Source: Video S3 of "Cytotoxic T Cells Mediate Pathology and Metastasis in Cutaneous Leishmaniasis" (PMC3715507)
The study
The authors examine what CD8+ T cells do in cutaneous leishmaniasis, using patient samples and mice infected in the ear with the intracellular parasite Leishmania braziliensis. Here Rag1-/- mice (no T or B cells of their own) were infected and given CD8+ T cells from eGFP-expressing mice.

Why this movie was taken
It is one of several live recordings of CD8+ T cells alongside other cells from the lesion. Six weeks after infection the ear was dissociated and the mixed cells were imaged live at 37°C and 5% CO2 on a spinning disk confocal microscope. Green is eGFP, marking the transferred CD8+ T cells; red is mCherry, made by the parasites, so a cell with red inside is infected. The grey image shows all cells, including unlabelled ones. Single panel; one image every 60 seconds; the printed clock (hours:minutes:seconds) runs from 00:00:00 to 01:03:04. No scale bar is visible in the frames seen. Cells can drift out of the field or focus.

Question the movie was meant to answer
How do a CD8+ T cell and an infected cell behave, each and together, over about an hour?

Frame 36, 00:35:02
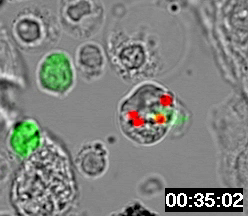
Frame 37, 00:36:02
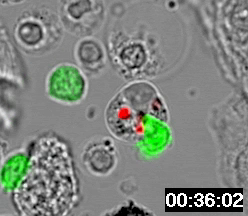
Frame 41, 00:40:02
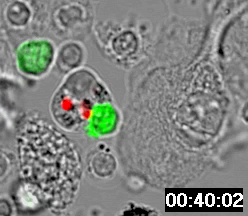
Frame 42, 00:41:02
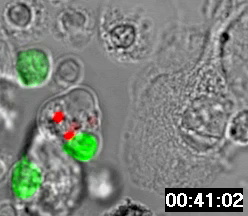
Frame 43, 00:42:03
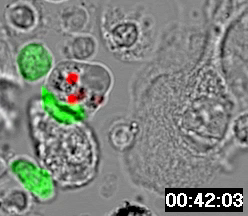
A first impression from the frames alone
A clear dome forms during the T cell's crossing and persists until the membrane balloons there. Seen: the infected cell is evenly granular and round before the crossing. As the T cell passes across it (34:02-36:02), a smooth area at one pole becomes sharply bounded. It bulges as a dome by 41:02 and is large and pale at 45:03-48:03, with granules and mCherry bodies packed toward the T cell. The notes record the membrane lifting from the dome at 49:03. The dome may not be only the nucleus: at 45:03 a fainter ring seems to lie inside a wider clear space, as if a nucleus sat in a fluid-filled blister. Inference: the lytic hit, or a loss of cortical attachment, may have come at or soon after the crossing. That would be more than ten minutes before rupture, which would then be the end of a slow process. A nucleus turned into profile by rotation is the simpler rival, and the two-lobed shape partly relaxed at 42:03.

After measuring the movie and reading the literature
Doomed cell's nuclear end clears before bursting
In the one infected cell seen to burst here, the end that seems to hold the nucleus turned smooth and bulged within a minute of a killer T cell crossing it, and stayed so for 13 to 14 minutes until the membrane lifted off there.

No dye, calcium or membrane marker exists for this movie, so cause is untested; and the sequence from clearing to bursting is one cell.

That infected cell, held by a CD8+ T cell for over half an hour, changes abruptly as the T cell crosses it, though not quite as first described. It is not uniformly granular beforehand: a rounded, nucleus-like body already sits at one pole in frames 29-34. Between 35:02 and 36:02 that pole turns smooth and bulges. Texture there falls from 24-31 before the crossing to 17, then 11-21. The smoothest patch anywhere in the cell was 17-33 in frames 1-28 and 21 or more in frames 29-36; it is 10-15 afterwards. Focus, drift and a neighbouring nucleus do not change at that step.

The dome forms on the apparent nucleus. Its bearing stays at 69-83 degrees while the T cell moves to the other side, so in-plane turning cannot explain it. The apparent relaxation at 42:03 is the whole cell turning. A faint round body nearly fills the dome, with at most a thin clear crescent; a wide clear space appears only at 49-50 min, when the membrane lifts from a shrinking sphere. A large fluid blister at 45 min is mostly not supported.

Is it the start of death? In favour: the dome-side rim fades from 56-69 to 32 while a bystander's stays at 33-47, the state never reverts, and lift-off occurs there. A clear lobe opposite the T cell appears in 2 of 2 killed infected cells (S3 and S2). It is absent in 1 surviving infected cell despite 11 scored side changes and in 1 parasite-negative cell crossed here. Against: the outline barely grows, single-frame texture values nearly overlap (22.7 in frame 17, 20.9 in frame 41), the control rim drifts down slightly, S2's lobe never bursts on film, and an out-of-plane roll could unveil a normal nucleus. I put a pre-lytic step at about 55%, roll at 30%, squeezing at 10%, artefact at 5%. That the lytic hit came at the crossing is inference.

The paper reports target blebs with intact parasites, shows the S2 lobe in Fig. 4E and says T cells stayed several minutes after apoptosis in Video S3. Delays before death and large blebs before lysis are known elsewhere. What remains is the lobe's place on the nuclear pole and its timing: a modest, checkable instance of a known kind.

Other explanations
1. Benign roll or flattening that brings a normal nucleus out from under the granules, about 30%. FOR: nucleus at that pole before and after; red bodies change apparent brightness, so they moved in depth; area almost constant. AGAINST: in-plane rotation excluded by the fixed bearing; no reversal in 13 min even when the cell turns by about 70 deg; rim keeps fading. A roll about an in-plane axis is not excluded: no z-stack.
2. Mechanical squeezing by the passing T cell, about 10%. FOR: exact coincidence. AGAINST: 0 domes after 11 side changes on one cell in S1 and after 1 crossing of a parasite-negative cell here; the dome outlasts the crossing.
3. Focus, drift, rendering or splice artefact, about 5%. AGAINST: checks. The field jump at frames 40-41 (about 10 px, a large spread cell appears) comes four minutes after onset.
A purely fluid-filled blister before 49 min is unlikely (included in none of the above): internal texture and an inner outline are seen, and only a thin crescent could be fluid.

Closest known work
Nearest: PMC3715507 (opened, source): the same movies; reports target blebs, intact parasites and contact after death. Left as new: the nuclear position of the lobe, its onset at the T cell's crossing and the delay to lift-off, each in one cell (lobe opposite the T cell in two).
PMC8410835 (opened, passages): additive cytotoxicity against tumour cells; delays between perforin events and death, nuclear-envelope rupture. Same: delay between hit and death. Differs: calcium and NLS reporters, tumour cells, no clear nuclear dome in the passages read.
PMC8323222 (opened, passages): NK cells cause leakage and large blebs before lysis. Same: blebs then lysis. Differs: NK cells, epithelial cancer targets.
PMC3171411 (opened, passages): purified perforin gives calcium entry in dye-excluding cells within minutes. Same: early event before dye entry. Differs: no T cell.
PMC5325592 (opened, passages): CD8 cytotoxicity drives NLRP3/IL-1beta pathology in leishmaniasis; no staging of single-cell death seen.
PMC3206950 and PMC11322923 (search abstracts only, not opened): blebs with nuclear budding; nuclear swelling with blebbing in oncosis.

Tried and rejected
Outline area as a swelling measure: contaminated by T-cell contact and neighbouring rims. Dome-pole radius: tracer jumped to neighbouring edges from frame 39, not used. First fixed-window S2 smoothness took in background; replaced by hand-centred discs. Red-body bearing as a rotation marker: noisy. Neighbour-nucleus template poor outside frames 24-40. S1 side changes were scored automatically by centroid bearing, some when the T cell was partly out of focus, so they are not all proven crossings over the cell. Granular-cell disc fell to 17-18 in frames 19-20, before its crossing. A check crashed after two of three sheets; remade in a check.

